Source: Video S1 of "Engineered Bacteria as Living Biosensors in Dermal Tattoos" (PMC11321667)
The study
The authors enclose engineered E. coli in alginate hydrogel beads (microgels, about 150 µm across) made by microfluidics, expose them to temperature or chemical cues, and tattoo beads into skin models.

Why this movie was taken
It belongs to the temperature tests on beads in buffer, before tattooing. One microgel holds DH5α E. coli carrying a plasmid in which dasherGFP is under the control of an RNA thermometer, an RNA sequence designed to make translation depend on temperature. The sample is held at 40 °C on a heating stage. There is a single widefield fluorescence panel; green is GFP in the bacteria, and the gel itself is not labelled. The printed clock (h:min:s) runs from 00:00:00 to 02:00:00 over 25 frames, so about 5 min per frame if evenly spaced. Scale bar 20 µm.

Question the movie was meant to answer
Does the GFP signal of the enclosed bacteria change during two hours at 40 °C, and if so how, when and where in the microgel?

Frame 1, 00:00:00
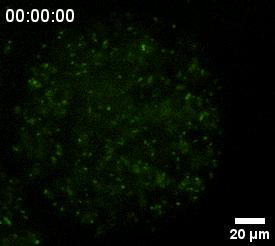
Each bacterium in this microgel is, by the movie's caption, a small thermometer. The E. coli transcribe dasherGFP mRNA whose leader is designed to respond to heat. In RNA thermometers generally, a folded hairpin hides the ribosome-binding site when cool and melts when warm, so ribosomes can start translation on mRNA that already exists (PMC4166951). GFP must then fold and oxidise its chromophore, so fluorescence should lag behind melting by minutes or more. If the protein is stable, as GFPs usually are, it should accumulate. The alginate holds the cells in place while letting small molecules such as oxygen and nutrients diffuse through. Two hours at 40 °C will test whether the trapped cells can still make the reporter, and whether all parts of the bead respond alike.

At the start, the cells are dim but not dark: they already stand clearly above the black buffer. Faint, separate points, probably single cells or small groups, are scattered through a bead about 135 µm across, and a few brighter clusters lie mostly toward its edge. Part of what is probably a neighbouring bead also holds dim cells. The weak signal could be leaky translation, GFP made before the movie or during warming, or autofluorescence; one frame cannot separate these. The haze between points probably comes from out-of-focus cells, so dark gaps need not be empty of bacteria.

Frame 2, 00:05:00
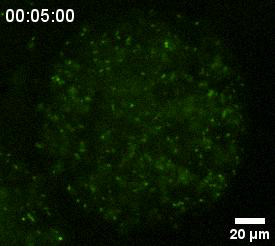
The bacteria have not clearly switched on the reporter after five minutes at 40 °C. The same single cells and clusters can be matched between frames, and most are about as bright as before. A slightly stronger diffuse glow lies between them, but the signal outside the bead rises too, so background or focus could explain it as well as new GFP. A quiet start fits the expected lag: even if the RNA hairpins have already melted, ribosomes must make GFP and its chromophore must mature before a cell brightens. The cells may also still be warming.

The gel is doing its job as a cage. The bacteria keep their spacing while the whole bead shifts by about 15 µm, and the cells in the neighbouring bead shift by the same amount, so this is probably stage or sample drift rather than swimming. Individual cells can therefore be followed by their place in the pattern.

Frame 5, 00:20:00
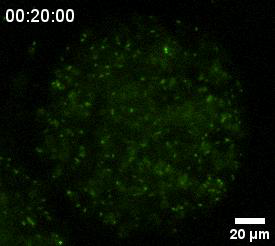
The bacteria still hold the reporter near its starting level at 20 minutes. The same cells and clusters can be followed throughout, and none brightens steadily beyond frame-to-frame flicker. The haze seen at five minutes has since weakened, most clearly outside the bead, so that small rise was probably background rather than new GFP.

The bead itself is unlikely to cause the delay: heat should cross so small a volume of wet gel in well under a second, so centre and edge cells should warm together once the surrounding buffer does. RNA hairpins generally melt in less than a second too. The slower steps are probably buffer warming, GFP synthesis and chromophore maturation. Synthesis may be limited by scarce mRNA or by low energy and amino acids in cells kept in buffer. New protein may also be accumulating below what this image can detect.

No cluster visibly enlarges, so there is no sign of growth yet, and the cells stay fixed in the gel.

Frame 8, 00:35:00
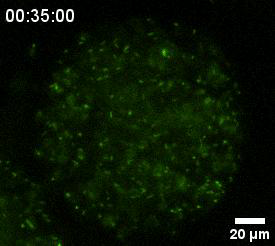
The bacteria have begun to brighten across the whole bead, though only slightly. Between 20 and 35 minutes the bead's signal above the buffer climbs in small steps, by about a sixth in all, and nearly nine in ten of the cells and groups that can be followed are brighter. The glow from deeper cells rises by about a fifth, and the centre gains as much as the rim. The neighbouring bead rises by a similar amount, so this is not peculiar to one gel. The buffer hardly changes, so background explains little of it.

The left-edge and lower right clusters gain about a fifth, little more than typical cells, and the bright top cluster barely gains. The response is therefore shared rather than led by the brightest groups. Edge cells might get more oxygen, which the chromophore needs to mature, but an equally quick rise at the centre gives no sign of a shortage there. Other GFPs mature in roughly five minutes in E. coli (PMC3796512), so if dasherGFP is similar, slow synthesis probably limits the rise more than maturation does. There is still no clear growth.

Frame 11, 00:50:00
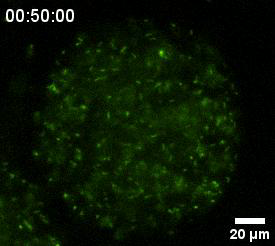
The bacteria keep adding reporter at about the same gentle pace, and the gain remains bead-wide. Between 35 and 50 minutes the bead's signal above the buffer grows by about a seventh, and about nine in ten of the cells and groups that can be followed are brighter. Sharp points and the glow from deeper cells rise together. The buffer outside darkens slightly over the same time, so unlike the rise at five minutes, this one is not background. The top and left-edge clusters brighten too but do not pull far ahead of the rest.

A slow, gradual rise would fit GFP building up from modest translation in cells with limited resources. The groups do not visibly enlarge, so the gain probably comes from more GFP per cell rather than more cells, although elongation too small to resolve cannot be excluded. Without division, little of that GFP would be diluted. The pattern shifts only about 2 µm as a whole, and the gel still holds the cells in place.

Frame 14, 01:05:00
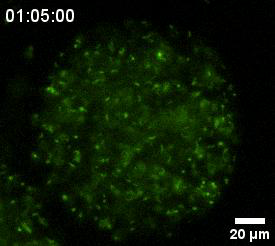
The bacteria continue to accumulate GFP across the bead, a little faster than before but with no sudden switch-on. Between 50 and 65 minutes the bead's signal above the buffer rises by nearly a fifth, and about nine in ten followed cells and groups gain, while the surrounding buffer stays dark. Sharp cells and blurred groups both gain, which makes a focus change alone unlikely. The bright top cluster hardly gains, while groups inside the right edge strengthen clearly, so the increase does not follow starting brightness.

The interior brightens as much as the rim, so oxygen shortage there is not obviously blocking chromophore maturation, although widefield light mixes depths. The rise would fit continued translation of a stable protein. Constant synthesis without loss would give a straight climb, so a quickening one hints that the cells' output is itself increasing. Warmth could also speed synthesis or maturation in general, and without a cooler control this movie cannot assign the gain to the RNA thermometer.

The fluorescent points become very slightly broader overall, too little to tell early elongation from blur.

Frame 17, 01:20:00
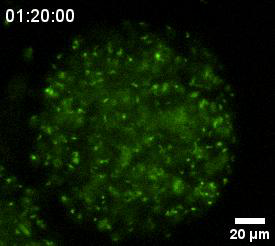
The bacteria add GFP faster now. Between 65 and 80 minutes the bead's signal above the buffer rises by more than a fifth, a larger step than in the previous fifteen minutes, and over nine in ten followed cells and groups are brighter. The glow right of the bead's centre and in the upper left interior strengthens, as do blurred groups in the lower right, while the surrounding buffer stays dark. Some sharply focused single rods, including the one near the centre, gain only a little. A small focus shift could move light from sharp cells into haze, but would not easily explain a rise in both.

The cells are responding unequally to the same heat. Plasmid copy number, mRNA supply or remaining energy could set how much GFP each makes; some may be inactive. Clusters also sum the output of many cells, so gains show there first. A quickening rise would follow if mRNA or protein-making capacity increases, or if the cells are growing.

The cells hold their arrangement through a roughly 1–2 µm shared drift. The left-edge group looks slightly broader, but this could be elongation, blur or neighbours brightening.

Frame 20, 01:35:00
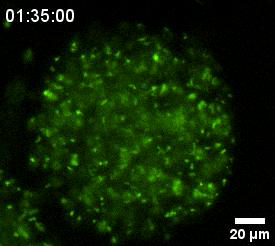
The bacteria build up GFP at the fastest pace so far. Between 80 and 95 minutes the bead's signal above the buffer rises by about a quarter, and nearly every followed cell or group brightens. The top and left-edge clusters, groups near the upper right edge and the lower right cluster all gain, and the glow from deeper cells rises by a similar fraction while the surrounding buffer stays dark. Renewed gain in clusters that had lagged suggests they had not reached a ceiling. Continuing translation, with little loss of GFP, would explain this. The quickening suggests that the cells' total output of GFP is increasing.

The response still looks uneven. The sharp single cell near the centre fades and blurs, more likely from leaving focus than from losing GFP. Neighbouring cells shift together by about 1–2 µm, perhaps with a slight turn of the bead, so focus could contribute to individual gains too. The gel keeps their arrangement. The left-edge and top groups broaden by roughly a fifth in area, which could be growth but could equally be blur, so division is neither shown nor excluded.

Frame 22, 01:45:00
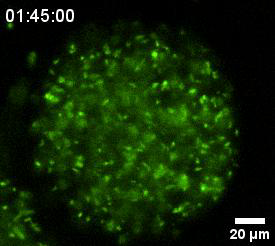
The bacteria go on accumulating GFP at about the peak pace, although single-cell changes in this interval are confused by the bead moving. Averaged over the bead, the signal above the buffer grows by about a seventh in ten minutes, in centre and rim alike. Turning the bead cannot explain that, and the neighbouring bead also brightens by about an eighth. The bead turns by about three degrees, almost all in the last five minutes, and carries its cells up to about 6 µm, while cells in the neighbouring bead shift the opposite way. Each gel is therefore moving separately, perhaps pushed by slight buffer flow, and this is not stage drift alone. The alginate still holds neighbouring cells in nearly the same arrangement, so they are being carried rather than swimming.

The groups right of the bead's centre and near its upper right edge strengthen strongly, and the buffer stays dark. That fits continued translation in many cells. Some rods sharpen as others along the top edge blur, so the focal plane now cuts different cells, and single-cell gains or broader outlines here are weak evidence for GFP or growth.

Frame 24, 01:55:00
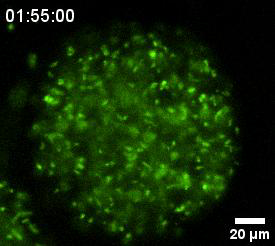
The bacteria keep the GFP they have made, but its accumulation slows sharply. The bead's signal above the buffer rises by only about a twentieth in ten minutes, nearly all of it in the first five, less than half the previous pace. The neighbouring bead does not rise at all. Because two beads that move separately level together, refocusing of one gel is an unlikely cause, whereas a shared change in the cells or illumination could explain it. Energy, amino acids or oxygen running low is one possible reason; photobleaching keeping pace with new GFP is another.

Blurred groups near the bead's centre and lower interior stand out more, while several sharp rods in the left half soften or fade and a few become ring-like, as out-of-focus cells can, so the focal plane has probably moved too. The left-edge and top clusters are close to the brightest the display can show, so their steadiness argues against large losses but cannot show whether they still gain.

The bead turns about one to two degrees more, carrying its outer cells roughly 2 µm with their arrangement intact, while cells in the neighbouring bead shift differently. The top cluster looks broader but also softer, so blur explains it better than division.

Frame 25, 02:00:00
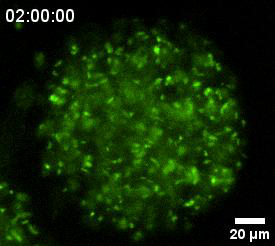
The bacteria end two hours at 40 °C holding their GFP, with no further gain in the last five minutes. The bead's signal above the buffer is level to within about one percent, and the neighbouring bead dips slightly. The top cluster sharpens again, which supports blur rather than division as the main cause of its earlier broadening. Synthesis may have slowed or stopped, but bleaching or a shift of focus could also flatten the signal, so a true plateau in GFP is unproven.

The bead turns about two degrees more and drifts about 5 µm with its cell pattern intact, while the neighbouring bead hardly moves. Buffer flow could be pushing it.

Over the movie, the trapped cells roughly tripled their signal. The rise was visible across the bead by 35 minutes, quickened between about 65 and 95, and levelled after about 110, with centre and edge in step throughout. More GFP per cell is a likely source; growth may contribute, since the bright points broadened gradually. That fits heat-released translation of a stable reporter, but only a cooler control could credit the RNA thermometer.

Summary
By the caption, each trapped E. coli carries dasherGFP mRNA with a heat-sensitive leader. In RNA thermometers generally, warming melts a hairpin and frees the ribosome-binding site (PMC4166951). Translation, folding and chromophore maturation follow, and stable GFP accumulates. At 0 min the cells are dim but already visible, and through 20 min they show no lasting gain. From then the whole bead brightens in small steady steps: by about a sixth between 20 and 35 min, then faster, with the steepest climb at about 80–105 min. The signal levels at 110–120 min, roughly three times its value at 20 min as displayed. The neighbouring bead follows nearly the same course, including the levelling. Other GFPs mature in about five minutes in E. coli (PMC3796512), so maturation alone would not explain a rise that quickens for over an hour; rising synthesis or cell growth could. The alginate largely keeps the cells' arrangement while the bead drifts and, after 100 min, turns. More GFP per cell could explain the rise, but growth is not excluded.

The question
Yes, the GFP signal rises during two hours at 40 °C, and the movie answers "whether", "when" and "where" well. Sharp cells, clusters and deeper glow all brighten while the buffer stays dark; refocusing alone would not do that. The rise starts between about 20 and 35 min, passes halfway near 80 min and levels after about 110 min. Centre and edge gain by nearly the same factor at the same time, although widefield light mixes depths. The cause stays open. There is no cooler bead or reporter lacking the thermometer, and the paper's supplement lists this video under bacteria without RNA thermometers, which conflicts with its caption. In the paper's IPTG-treated bead (Video S2), GFP also lags by roughly half an hour and then accelerates, so this time course is not specific to RNA melting.

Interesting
1. The bacteria respond unequally: most cells and groups followed from the start gained between about 1.4- and 3.4-fold, and others that were faint early end bright. Plasmid copy number, energy state, cell number or focus could explain this. I am fairly sure of unevenness between groups, less so between single cells. A constitutive second reporter, confocal stacks and a viability stain would test it.

2. The bright points broaden gradually, by about a tenth overall even after allowing for image noise, and the broadening begins before the bead turns. Slow growth is possible: in the IPTG-treated bead the bacteria lengthen into chains or filaments within two hours, and in Video S3 they form round colonies over hours at room temperature. A slight loss of focus would broaden points equally, so my confidence is low. A membrane dye or a division-blocking drug such as cephalexin would separate growth from brightening.

3. A few fluorescent objects beyond the bead's upper left edge brighten and, from 105 to 120 min, drift with the bead without clearly sharing its turn. They could be escaped cells, a gel fragment or an out-of-focus bead. Their presence is clear, their identity a guess. Labelling the alginate and plating the buffer would test for escape.

